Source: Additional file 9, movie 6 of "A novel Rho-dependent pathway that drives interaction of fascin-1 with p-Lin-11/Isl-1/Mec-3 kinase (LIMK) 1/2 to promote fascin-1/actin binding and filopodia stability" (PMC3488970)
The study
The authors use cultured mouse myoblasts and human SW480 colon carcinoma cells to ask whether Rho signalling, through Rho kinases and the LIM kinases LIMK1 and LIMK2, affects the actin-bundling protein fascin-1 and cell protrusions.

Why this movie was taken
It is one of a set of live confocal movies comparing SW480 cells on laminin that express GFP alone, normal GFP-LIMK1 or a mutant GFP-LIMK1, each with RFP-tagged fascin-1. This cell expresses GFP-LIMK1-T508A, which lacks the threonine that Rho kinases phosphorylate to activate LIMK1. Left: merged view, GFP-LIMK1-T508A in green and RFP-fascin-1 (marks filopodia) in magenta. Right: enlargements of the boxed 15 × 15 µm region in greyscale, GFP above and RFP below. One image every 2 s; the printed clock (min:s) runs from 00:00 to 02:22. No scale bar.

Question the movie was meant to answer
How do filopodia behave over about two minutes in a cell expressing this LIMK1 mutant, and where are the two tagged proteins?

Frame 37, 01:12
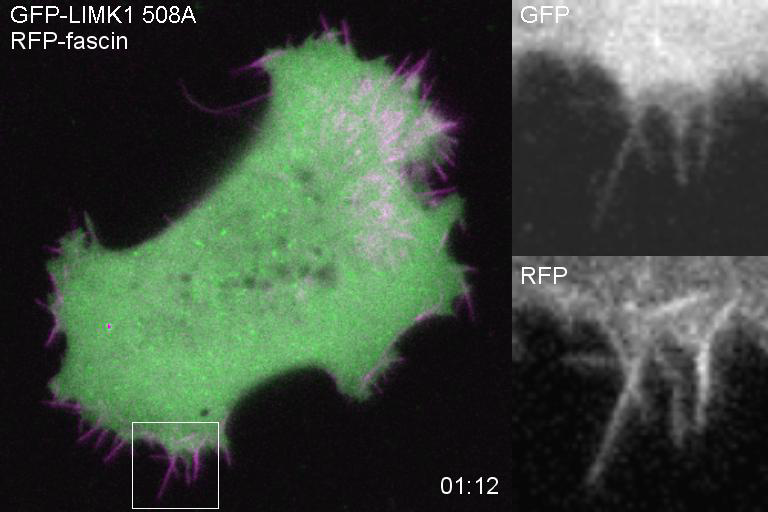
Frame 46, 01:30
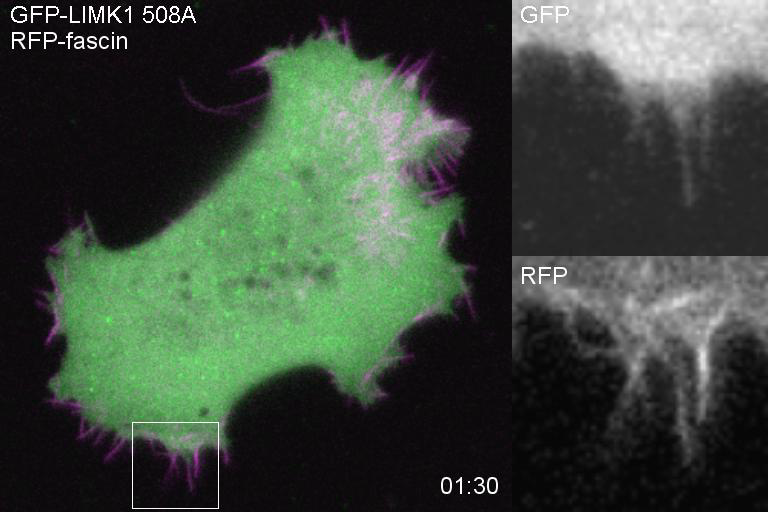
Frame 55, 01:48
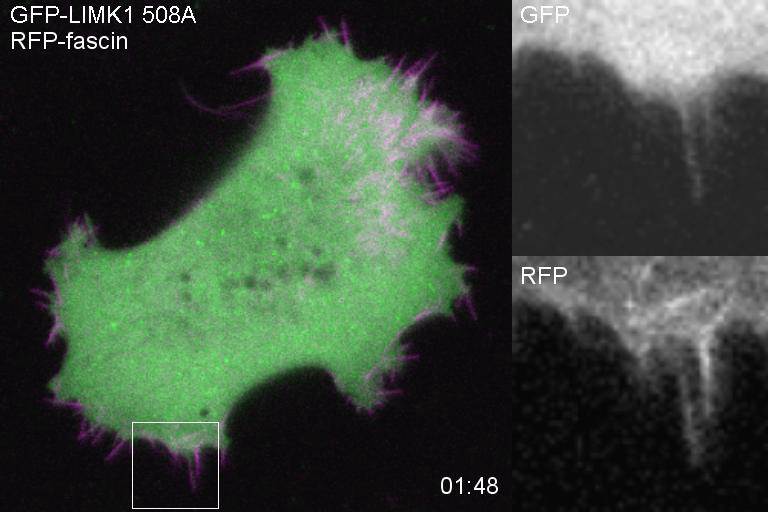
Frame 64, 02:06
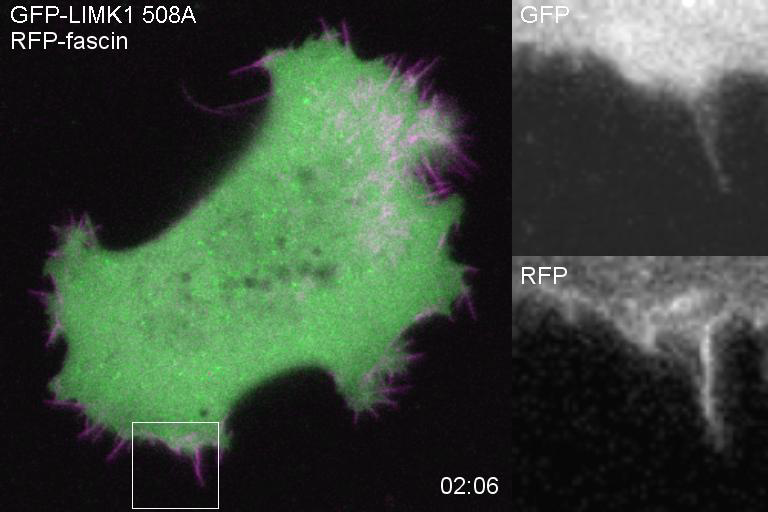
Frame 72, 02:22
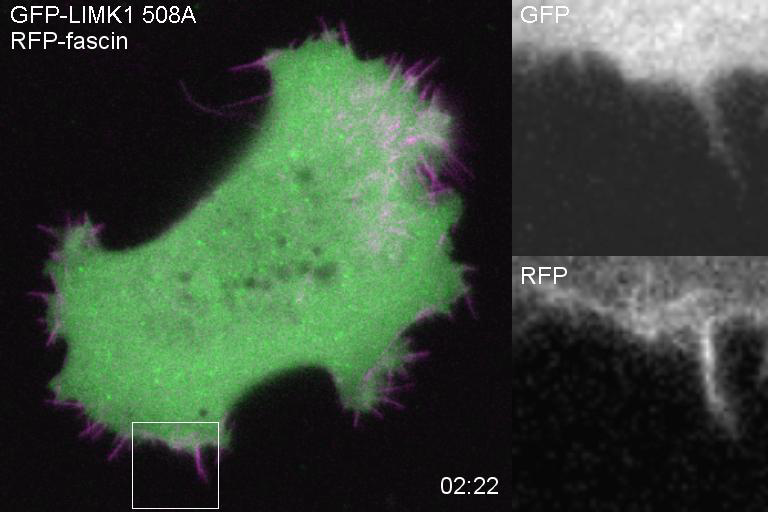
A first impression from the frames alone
A young filopodium swings onto an anchored one, and the pair becomes one shaft that bends as a unit. Two separate fascin shafts at 01:48 form a narrowing V, meet first toward their tips by about 02:00, and look like a single shaft from about 02:04 to the end. The inner part is bright in fascin, and the weaker outer part bends onward in the direction of the earlier swing. Fascin can cross-link parallel filaments, and lateral fusion of filopodia is known in other cells, so closing from the tips inward could be zippering by fascin or by membrane adhesion. Simple overlap in projection remains possible. If the bundles merge, this is a way to make a thick filopodium without new nucleation. The kinked outer segment would then mark where the thick bundle steps down to the younger, thinner one.

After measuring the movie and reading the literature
Swinging filopodium crosses its neighbour's line; fusion unproven
A thin new cell protrusion swings against a brighter neighbour until the two look like one bent shaft, but its free end has passed to the other side and the two look separate again near the older one's tip, so the movie cannot tell whether they joined nearer the base or simply overlap.

Filopodia of this carcinoma cell swing sideways; the question is whether a young one that swings onto an older, fascin-rich neighbour fuses with it. The decisive tests, shaft height and resolution of two cores, cannot be run on this movie, so fusion is neither shown nor excluded. This is one event in one cell.

The approach is real. Two fascin shafts form a V that closes between 02:04 and 02:08, from the older shaft's tip about 1.6 µm towards the cell in roughly 4 s; at 02:06-02:08 the pair is as narrow as one shaft. The young shaft's free end then goes from the left to the right of the old shaft's line, travelling about 1.4 µm after first overlap, and stops at 02:12. So the bent outer segment is the young filopodium, as the reader guessed.

'A single shaft to the end' is too strong. In frames 67-72 the last micrometre of the old shaft is broader and more two-peaked than when that shaft stood alone: 5-6 of 6 frames against 0-7 of 22. Full-length fusion is therefore less likely, but not excluded, since that test gives false positives in up to 32% of null frames. Nearer the base the shafts are not resolved again (0/6 and 1/6 frames).

Two of my own arguments failed. The apparent change of side in the two-peak fit is mimicked by a haze beside the lone old shaft, and the GFP/RFP gradient depends on channel alignment. Other facts speak for some attachment: the kink, the stop, and a 0.3 µm shift of the old shaft. Summed fascin is only additive.

Similar encounters appear in 2 of 5 other movies, by eye: one crossing in a GFP-fascin control and one apparent merger in a GFP-only cell. Neither cell expresses the mutant, so nothing links the event to LIMK1-T508A.

The paper prints the event in Figure 8C at 20 s steps, where it looks like a merger, and reports only motility equal to controls. Tip-first, zipper-like fusion followed by bending is described in fibroblasts (PMC7296148). I rate sweep-past with overlap at 0.50, partial joining 0.33 and full fusion 0.12 (judgement, not calculation).

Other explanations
(a) Partial zippering: joined over the inner part, young shaft leaving before the old tip. About 0.33. For: inner part unresolved, kink, stop, small shift of the old shaft, tip-first closing. Against: two converging roots closer than one shaft width (about 0.4-0.5 µm) would look the same; no gain in fascin beyond addition; closing from tip inward would not leave the tip open.
(b) Full-length fusion into one shaft, the reader's main reading: about 0.12. For: frames 64-65 look single and movie 4 has a similar-looking event. Against: the old shaft's last micrometre is two-shaft-like in 5-6 of 6 late frames, though that test has up to 32% false positives per frame and the frames are not independent.
(c) Rearrangement of a single shaft, or display, registration or drift effects making the late picture: about 0.05. Drift is under 1 px; an asymmetric RFP haze right of the old shaft is real and was allowed for with the null.

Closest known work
PMC7296148 (opened): laterally drifting actin bundles/filopodia of fibroblasts collide and merge 'like a zipper', tips first (attributed there to Svitkina et al. 2003, not opened), then thin, buckle and move off at a new angle. Same: tip-first closing, then a bent end. Differs: lamellipodium-embedded bundles that fuse; here free filopodia of a carcinoma cell, fusion unproven. Left as new: at most one more unproven example, in another cell type.
PMC5478281 (abstract only): axon shafts zipper and unzipper; other structure and scale.
PMC8960877 (abstract only): filopodia twist, rotate and buckle; a possible source of the swing.
PMC3488970 (source, read in part): event printed in Figure 8C, not described.

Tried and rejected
Sign change of the two-peak RFP fit: withdrawn, the old shaft alone gives the same +14 to +16 px component. GFP/RFP gradient across the pair: withdrawn; at y=146-158 the pair's gradient is 0.07-0.14 for shifts of 3-0 px but the lone old shaft's runs from -0.01 to 0.19, and at y=168-176 the young shaft alone in frames 67-72 gives 0.10. At y=154-162 with a 2 px shift the pair (0.12) does exceed the lone old shaft (0.01), but not the young shaft's own late gradient. Right-flank rise at y=142 from 20-23 to 37-49: weakened, since the lone old shaft had 50 there in frames 6-27 when brighter (relative to its peak 0.35, against 0.53 late). Fascin sum: additive, cannot decide. Two-peak dB scores: inflated by the haze. Straight-rod model: poorer after contact. Literature searches 37-39 found nothing closer.

